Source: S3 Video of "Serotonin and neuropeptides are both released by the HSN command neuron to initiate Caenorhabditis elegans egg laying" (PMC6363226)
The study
The authors ask how serotonin and a neuropeptide made by the HSN motor neurons act together in egg laying, using mutants, optogenetics and calcium imaging of the vulval muscles in intact, freely behaving adults.

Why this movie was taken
It illustrates the imaging method. The vulval muscle cells, types vm1 and vm2, express GCaMP5 (calcium-sensitive, green) and mCherry (calcium-insensitive, red). Each side of the animal has two vm1 and two vm2 cells. False colour shows the GCaMP5/mCherry ratio: blue is low calcium, yellow/red is high. Single panel, with a title card, on-screen text and a freeze at the end. The focus is changed during the clip; the caption calls both positions "more lateral", but the S2 Video legend implies that the first is medial. Recordings were made at 20 frames per second with a 20X objective, with the stage moved by hand to follow the worm. Genotype, playback speed and scale are not stated for this clip.

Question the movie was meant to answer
How well can individual vulval muscle cells be told apart at each focus, and where within the muscle group does calcium change?

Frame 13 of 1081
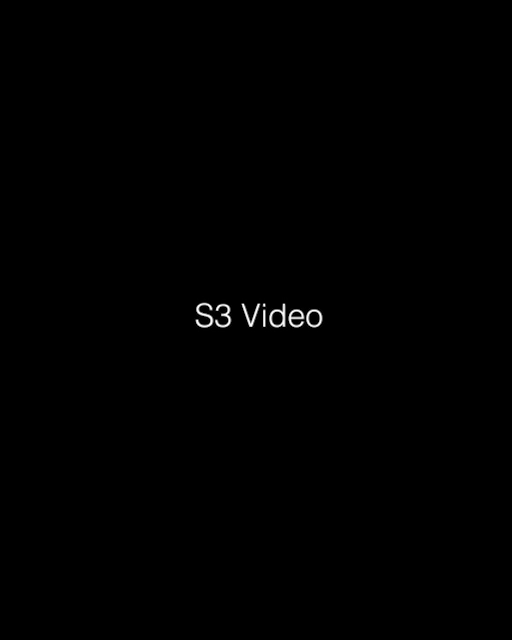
The vulval muscles of an adult *C. elegans* are the effectors of egg laying: vm1 and vm2 cells, two of each on either side, lie anterior and posterior to the vulva and pull it open when they contract together. From earlier work, the HSN and VC motor neurons synapse mainly onto vm2, and gap junctions link the muscle cells and could help them act in concert. HSN serotonin and neuropeptide are thought to make the muscles more excitable, so calcium enters more readily and drives contraction. Worms normally alternate long quiet periods with active bouts of a few minutes. Calcium transients that stay local, often in vm1, give weak twitches, whereas transients shared by vm1 and vm2 can release eggs.

GCaMP5 reports calcium in these cells, and its ratio to mCherry partly corrects for movement and focus. The experiment asks whether vm1 and vm2 can be resolved at each focal position, and therefore whether a transient is confined to part of the group or spread through it. Cells stacked in depth may blur together, so an apparently shared signal need not be shared.

Only the title card is visible so far, so the muscles' calcium level, their contraction and the animal's egg-laying state are still unknown.

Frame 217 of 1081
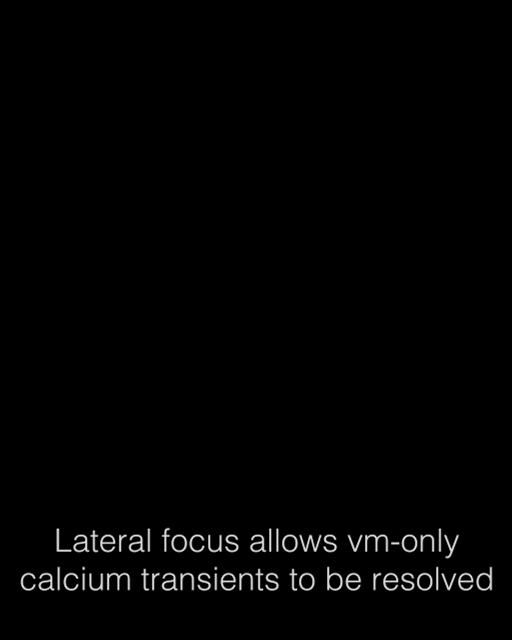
No muscle cell has come into view yet, so the vulval muscles' calcium and contraction remain unknown. The on-screen text does state the authors' claim: that a lateral focus lets "vm-only" transients be resolved. Since every cell imaged here is a vulval muscle, "vm-only" probably means vm1-only, that is, calcium rising in vm1 while vm2 stays quiet.

If so, the claim matters because a vm1-only transient would mean excitation has begun in one muscle type without recruiting its partner, despite the coupling between them. That would fit a twitch rather than the coordinated contraction that opens the vulva. The cells themselves have to show this: one muscle's GCaMP5/mCherry ratio should rise while its neighbour, in focus at the same time, stays low. A low ratio from a neighbour that is out of focus would be weaker evidence that it is silent.

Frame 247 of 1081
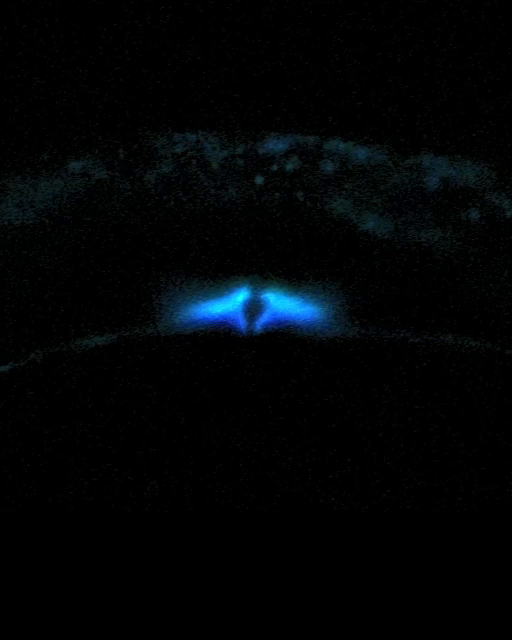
The vulval muscles are at rest in this first view: the muscles anterior and posterior to the vulva both show a low GCaMP5/mCherry ratio, and the lumen between them is a narrow dark gap. With little calcium available to drive contraction, the muscles are probably relaxed and not pulling the vulva open.

Each muscle group forks toward the vulva. From known anatomy, the arm reaching the ventral lips is probably vm1, and the deeper arm, which inserts near the uterus–vulva junction, is probably vm2. The deeper arms have a slightly higher ratio, but both are low, so this may be a baseline difference or overlap in depth rather than a transient. The arms merge away from the vulva, so cell boundaries are not resolved there.

The body curves with its ventral side concave at the vulva. In other work, muscle twitches are timed to body bends, but no calcium rise accompanies the bend here. One quiet moment cannot reveal whether the animal is in an egg-laying bout.

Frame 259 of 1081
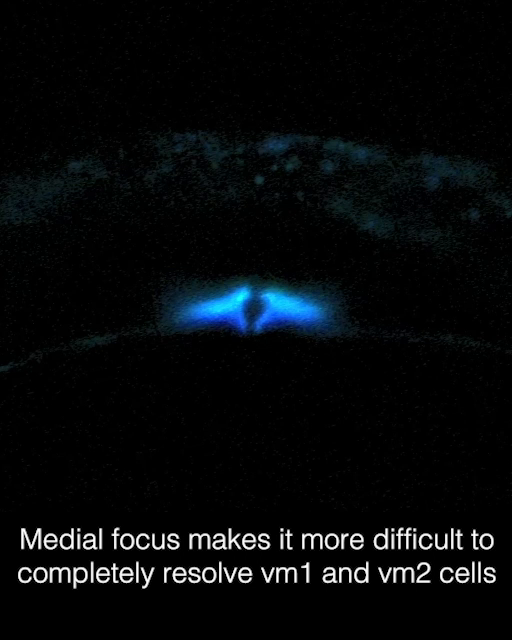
The vulval muscles show no change in calcium or shape: both groups keep the same low GCaMP5/mCherry ratio, and the lumen between them stays equally narrow. Even the fine background grain repeats, so this is probably one image held while the text appears. It therefore adds no evidence that the muscles stay quiet over time.

The text identifies this focus as medial, settling the conflict with the caption. A medial plane passes through the vulval slit, between the left and right muscle sets, so light from cells on both sides, above and below focus, probably adds together. That would explain why the arms look separate beside the lumen, where vm1 and vm2 diverge toward different attachments, yet merge farther out. It also weakens any reading of the deeper arms' slightly higher ratio as vm2-specific calcium. At this focus, a transient in one cell could look shared with its neighbours.

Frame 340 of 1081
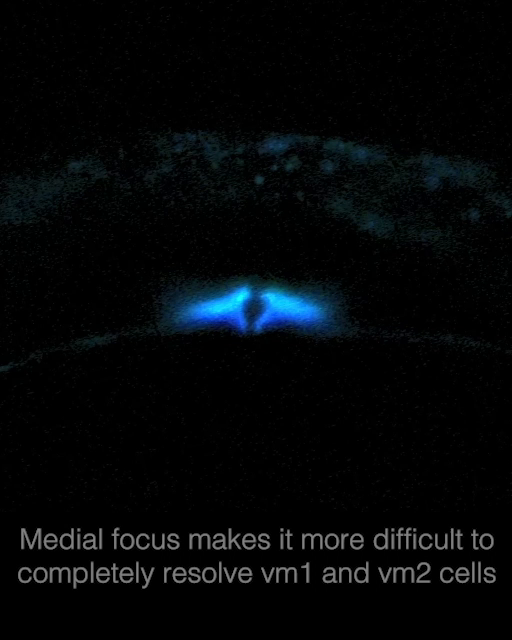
The vulval muscles still show resting calcium and a narrow lumen, but this adds no new physiology, because the held image noted earlier simply continues while its text begins to fade. The unchanged body supports that reading: in a freely behaving worm, some movement of the body wall or internal tissue would be expected over about 80 frames, yet the ventral bend and the faint granules deeper in the body, probably gut autofluorescence, keep exactly the same arrangement.

The apparent quiet therefore cannot be counted as a lack of calcium transients, nor as evidence that the animal is between egg-laying bouts. Vulval muscle transients in other recordings are brief, so judging whether these cells are silent, twitching in vm1 alone or recruiting vm2 requires live frames. What the image does offer is a low-calcium reference for the medial focus, against which a later rise in the ratio can be compared.

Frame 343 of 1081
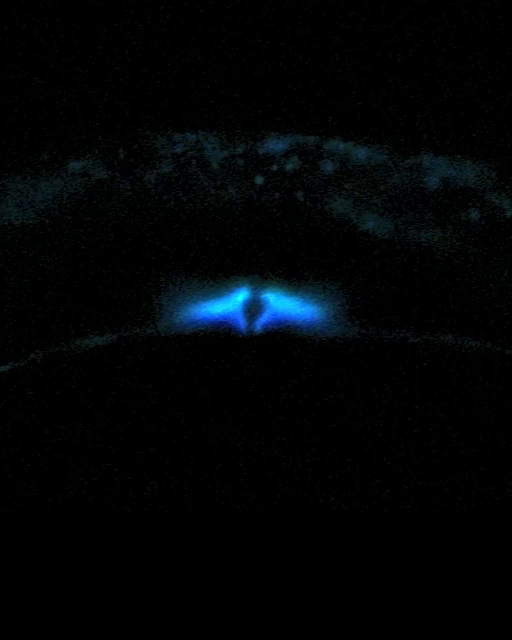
The vulval muscles did not change: both groups keep their low GCaMP5/mCherry ratio, the arms beside the lumen hold the same shape, and the vulva stays closed to the same narrow gap. Only the text has gone. The gut granules and ventral body wall also match the held image, so these three frames probably still belong to it and cannot show whether the muscles are silent or merely frozen between transients.

With the text removed, live recording may resume soon. A real transient at this medial focus should raise the ratio in a muscle arm, and if the calcium is enough to drive contraction, the arms should shorten and the lumen change shape. Those mechanical signs would help here, because blurred light from overlapping vm1 and vm2 cells makes the ratio alone a poor guide to which cell was excited.

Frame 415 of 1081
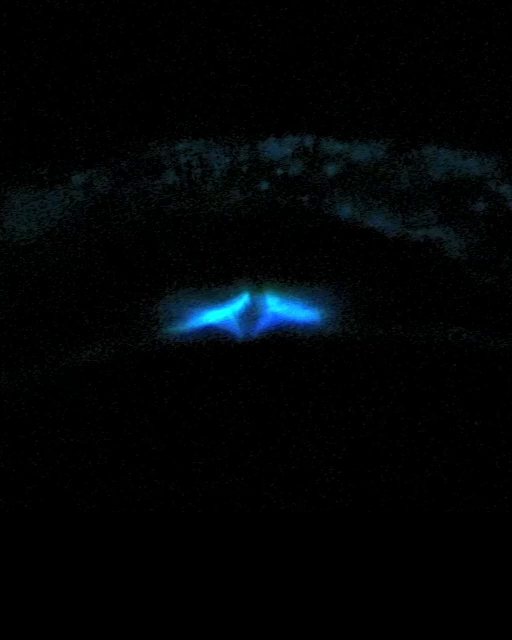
The vulval muscles stay near resting calcium now that live recording has resumed, which the shifting gut granules confirm. Neither group shows a strong GCaMP5/mCherry transient or shortens enough to pull the vulva open, so these frames are the first real evidence of quiet over time, though only for a short stretch.

The ratio does creep up slightly in the deeper, probable vm2, arms, more in one group than the other, while the probable vm1 arms stay lower. By the end the muscles have sharper edges, one group's tapering outer end emerges from blur, and the ventral body wall fades. The focal plane is therefore probably moving laterally, into the muscles on one side of the animal. Less mixed light from overlapping cells could explain both the clearer fork and the small ratio change, although a weak calcium rise is possible. The less distinct lumen fits leaving the midline slit better than contraction, which should reshape it while it remains in focus.

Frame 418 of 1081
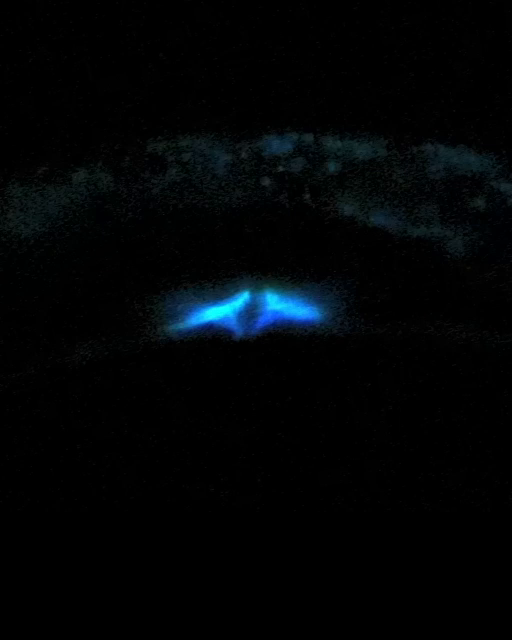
The vulval muscles stay near resting calcium and do not contract. Both groups keep a low GCaMP5/mCherry ratio, still slightly higher in the probable vm2 arms, and the arms neither shorten nor draw apart across the lumen. The slight rise suspected earlier has not grown into a transient, though these few frames are too brief to exclude a slow one.

What changes is mainly focus: gut granules soften or fade while staying nearly in place, and the haze around the muscles spreads slightly. The probable vm1 arms dim a little near the ventral lips, but that need not mean less calcium, since their ratio stays low and the gut blurs at the same moment. The plane is probably still moving through the animal, though its direction is unclear from this step alone. The fork remains visible, but vm1 and vm2 still merge away from the vulva, so a transient there could not yet be assigned to one cell.

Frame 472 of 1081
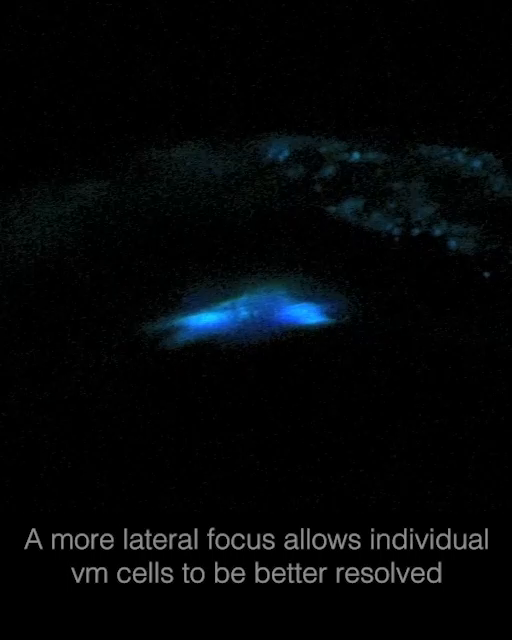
The vulval muscles remain at resting calcium while the focal plane moves from the vulval slit toward one side of the animal, settling the direction left open earlier. The lumen fades first; then the inner arms lose their sharp peak and the plane reaches two separate muscle bodies, anterior and posterior to the vulva. Gut granules sharpen in one region and blur in another, so focus explains this better than contraction, which should pull the vulva open.

One group now splits into two prongs at its outer end, probably its vm1 and vm2 cells diverging toward separate body-wall attachments. Fine streaks in the dimmer zone between groups could be vm2 muscle arms, where other work places HSN and VC input and coupling between vm2 cells.

The GCaMP5/mCherry ratio falls slightly rather than rising, so the earlier hint of a vm2 increase did not develop into a transient. The text claims better resolution, but the prongs still merge toward the muscle bodies.

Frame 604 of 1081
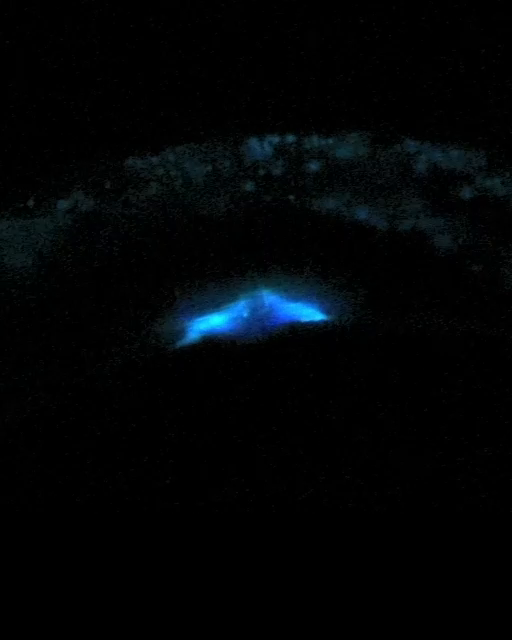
The vulval muscles stay near resting calcium while the focal plane moves farther to the side of the animal and then back toward the vulval slit. Most of the interval is a held image behind the text, which says nothing about how long they stay quiet. When recording resumes, a long thin outer prong of one group sharpens as both muscle bodies soften. The prong then blurs, a more ventral outer end replaces it, and a central peak with a thin seam returns.

The muscle bodies look higher in GCaMP5/mCherry ratio at the end than just after the hold, but only to the level seen earlier at a similar focus. The brightest parts also saturate the display when sharp, which pushes their apparent ratio up; the unsaturated parts hardly change. The outer ends lie closer to the vulva because the far-reaching prong has left focus, and the body's ventral bend is about the same as before, so neither a calcium rise nor a twitch is needed.

The thin prong and the ventral end appear at different depths, as separate vm1 and vm2 attachments would, but the cells still merge in the muscle body. No opening or egg appears.

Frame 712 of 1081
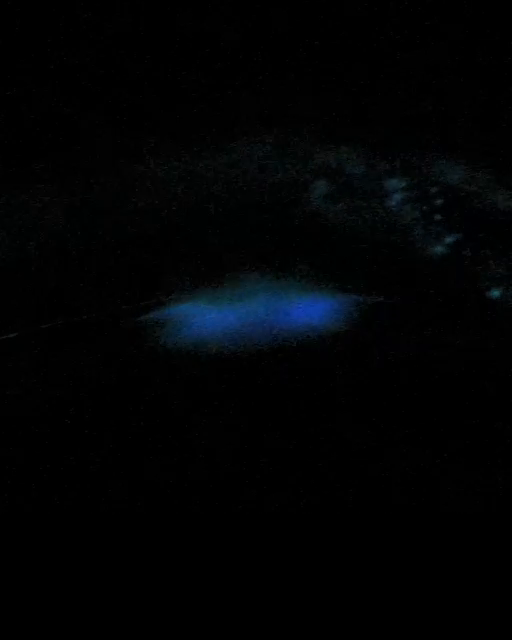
The vulval muscles probably stay near resting calcium while the focal plane moves back and forth and then past them. The peaked shape with the higher GCaMP5/mCherry ratio gives way to softer, lower-ratio muscle bodies, returns, and fades again as different gut granules come into focus. A weak, repeated twitch could also raise and lower calcium, but the same two shapes recurring with the granules fits focus better.

By the end, both groups are dim and merged, with fine lines running outward from them. These could be muscle attachments or cuticle, and would fit a plane near the animal's surface. The midpoint of this sweep, with two bodies and a thin prong on one, separates anterior from posterior muscles well, but vm1 from vm2 only partly. At neither focus does one cell clearly rise alone, and no opening or egg release is visible.

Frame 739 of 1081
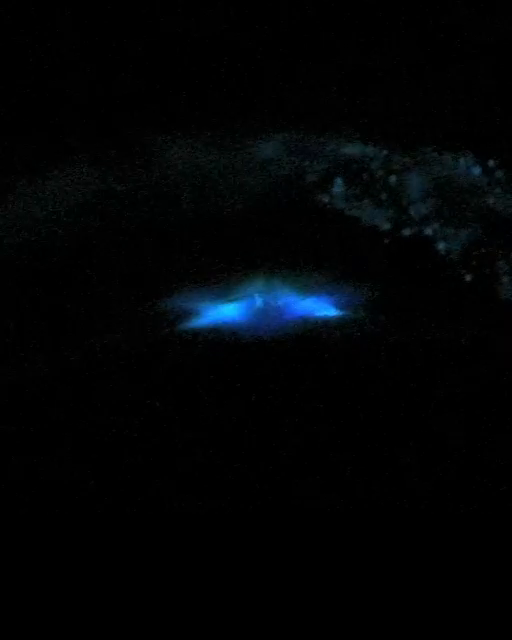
The vulval muscles probably stay near resting calcium as the focal plane returns from the animal's surface toward the vulval slit. The fine surface lines fade, a thin outer prong of one group sharpens first, and that prong then blurs while a more ventral outer end of the same group comes into focus. The two ends therefore lie at different depths. They probably belong to vm1 and vm2, which have separate body-wall attachments, with the more superficial end anchored farther toward the side of the worm. Which cell is which remains uncertain.

The GCaMP5/mCherry ratio rises modestly in both groups, slightly more in the one with the prong, and stays far below a strong transient. Gut granules sharpen at the same pace and the central seam returns, so clearer focus explains most of this. A weak shared calcium rise is possible, but the vulva does not visibly open. At this depth, anterior and posterior muscles separate well, whereas vm1 and vm2 still overlap near their bodies.

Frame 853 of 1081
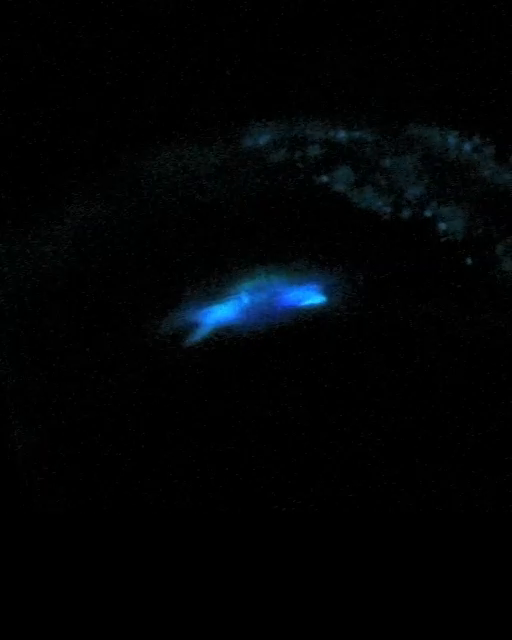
The vulval muscles rest through most of this interval, then are carried and slightly shortened as the worm tightens its ventral bend at the end, without a calcium transient. While the focus stays near the vulval slit, two pointed inner arms, probably vm2, flank the narrow gap. The GCaMP5/mCherry ratio holds a modest, nearly steady level in both groups. That plateau favours clearer focus over a brief shared calcium rise as the reason for the earlier increase.

The whole muscle set then tilts while the gut's arc steepens by several degrees, and its span falls by about a tenth. The ratio in both muscle bodies eases slightly as this happens, the opposite of what an active twitch should show, so the muscles are probably being compressed passively on the inside of the bend; tilt may add to the apparent shortening.

The inner peaks and seam fade while one group's outer end splits into two prongs again, matching the earlier lateral view and supporting separate vm1 and vm2 attachments. The other group looks blunter, with a slightly higher ratio along its ventral outer edge. No opening or egg release is visible.

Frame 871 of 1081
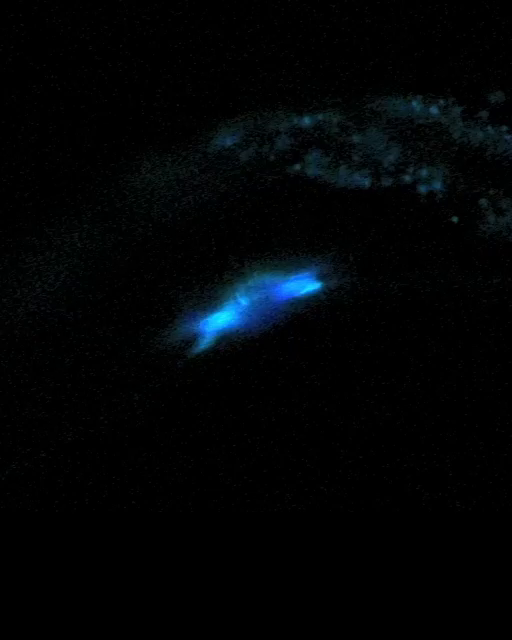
The vulval muscles are carried round as this part of the worm turns, with no clear calcium rise and no visible contraction. The muscles and gut rotate together by a similar angle of roughly ten degrees, the muscle set keeps almost the same overall span, and the ventral bend holds its depth, so the worm is mainly reorienting here.

The GCaMP5/mCherry ratio dips slightly and then recovers in both groups together, including the ventral outer edge of the unpronged group. The muscle edges soften during the dip and sharpen again with the recovery, so a small shift in depth or tilt explains it better than calcium, which would more likely rise in particular cells. The gut granules stay recognisable, so any shift in depth is small.

The unpronged group's outer end now resolves into two strands, probably vm1 and vm2, but its higher-ratio strand cannot be assigned to either with confidence. The region between the groups stays low, and the vulva does not visibly open.

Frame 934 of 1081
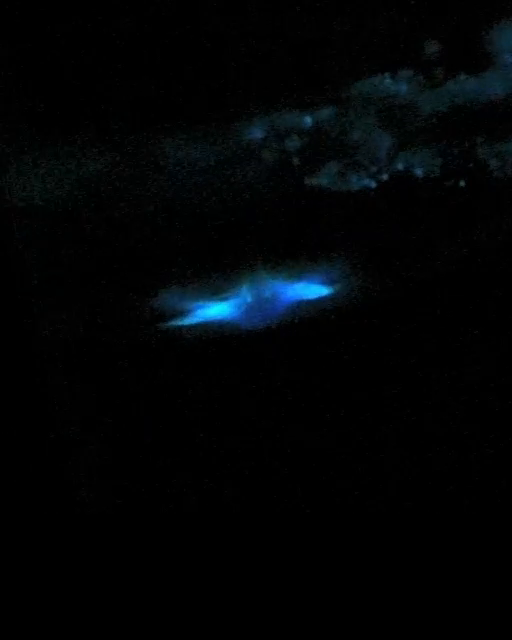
The vulval muscles are probably being passively stretched as the worm relaxes its ventral bend, without a strong calcium transient. The muscle set first steepens slightly at nearly constant span while the bend holds. It then swings back as the gut's arc straightens, until this part of the body is about straight or slightly bent the other way. As it straightens the muscle set lengthens by roughly a seventh, mostly because the pronged group's ventral strand draws out. Active contraction should shorten these cells, so this argues against a twitch, although tilt could also bring more of a strand's length into view.

The GCaMP5/mCherry ratio stays modest in both muscle bodies and low between them even as the body bend changes, so relaxation and stretch have not by themselves raised calcium. The ventral strands of both groups show a slightly higher ratio than their deeper partners, a pattern that could come from calcium confined to one muscle type. The deeper strands are blurred, however, so their low ratio does not show that they are silent, and vm1 and vm2 remain unassigned. No vulval opening or egg is visible.

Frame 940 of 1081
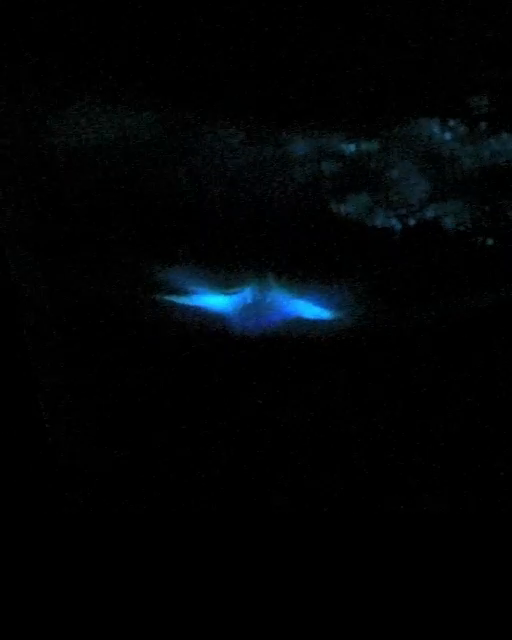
The vulval muscles are carried round as this part of the worm swings, without visible contraction. The muscle set and gut granules turn together by about the same angle, while the distance between the outer ends barely changes. The body is therefore mainly reorienting, and the passive lengthening suggested earlier does not continue.

The GCaMP5/mCherry ratio stays modest in both muscle bodies and low between them. In the unpronged group, the higher-ratio strip looks slightly longer by the end, and the inner arms beside the central gap become clearer, as a small tilt or focus shift would produce. A weak calcium rise remains possible, but no shortening or vulval opening supports it.

The pronged group's deeper strand becomes slightly easier to see yet keeps a low ratio beside its higher-ratio ventral partner. That contrast persists through the swing, which modestly favours a real difference between cells, perhaps only in resting level. The deeper strand is still blurred, so vm1-only activity is not established.

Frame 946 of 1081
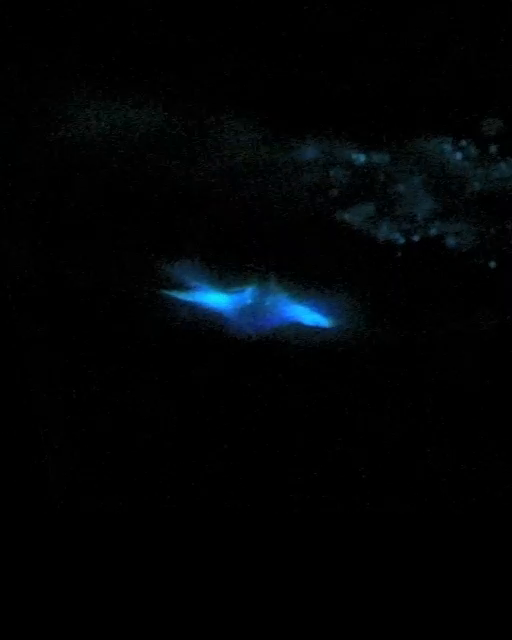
The vulval muscles are still being carried by the worm's swing as the body begins to bend ventrally again, and they show no calcium transient. The muscle set turns by about ten degrees, the gut turns with it, and the gut's arc starts to curve back around the vulva. The muscles' outer ends draw only slightly closer, as the returning bend or a tilt would produce, and the central gap does not open.

The GCaMP5/mCherry ratio eases slightly in the outer ventral strand of the pronged group and in the other group's body, the opposite of what a contraction-driving calcium rise would produce. At the same time the gut's haze resolves into small points and the inner arms beside the gap sharpen, so the focal plane has probably shifted a little within the body.

The pronged group's deeper strand now stands out more clearly, and its contrast with the ventral strand narrows. My earlier suggestion that this contrast reflects a real difference between cells is therefore weakened: it depends at least partly on depth. The fork itself is better resolved, but vm1 and vm2 still merge in the muscle body.

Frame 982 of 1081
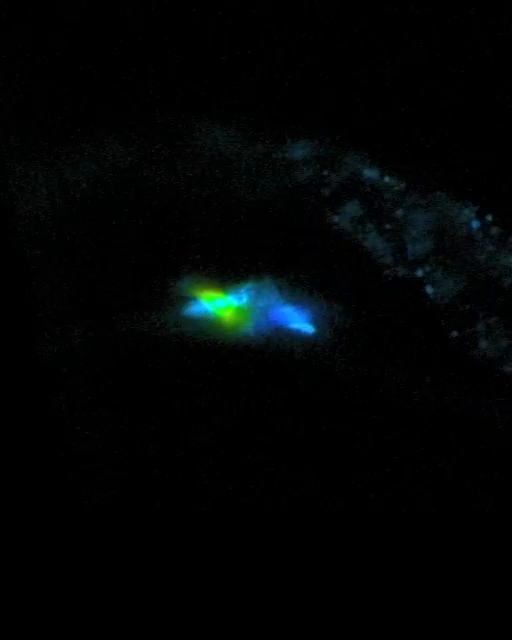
A calcium transient now fires in one muscle group and stays largely within one cell type, probably vm1. The muscles stay quiet until about frame 960. The GCaMP5/mCherry ratio in the pronged group then climbs to near its highest level within about ten frames and stays high to the end of the interval. The high-ratio strand runs from the deeper outer prong to the ventral vulval lips, as vm1 should, and both ends rise together as far as the frames can tell. It crosses a low-ratio strand linking the ventral prong to the deep inner arm, probably vm2. The deeper prong is therefore probably vm1, so the ventral strand's slightly higher ratio earlier was not a sign of vm1 activity.

The group across the vulva stays low, so excitation has not visibly spread through the coupled muscles. The transient starts while the worm is bending ventrally again after straightening, the phase at which vulval muscle twitches were found in earlier recordings (PMC5142809).

Both groups shorten, the quiet one about as much as the active one, and the shortening begins well before the calcium rise. Ventral bending therefore explains most of it, and a twitch is possible but not shown. No wide opening or egg appears. The crossing strands still overlap, so a small vm2 rise cannot be excluded.

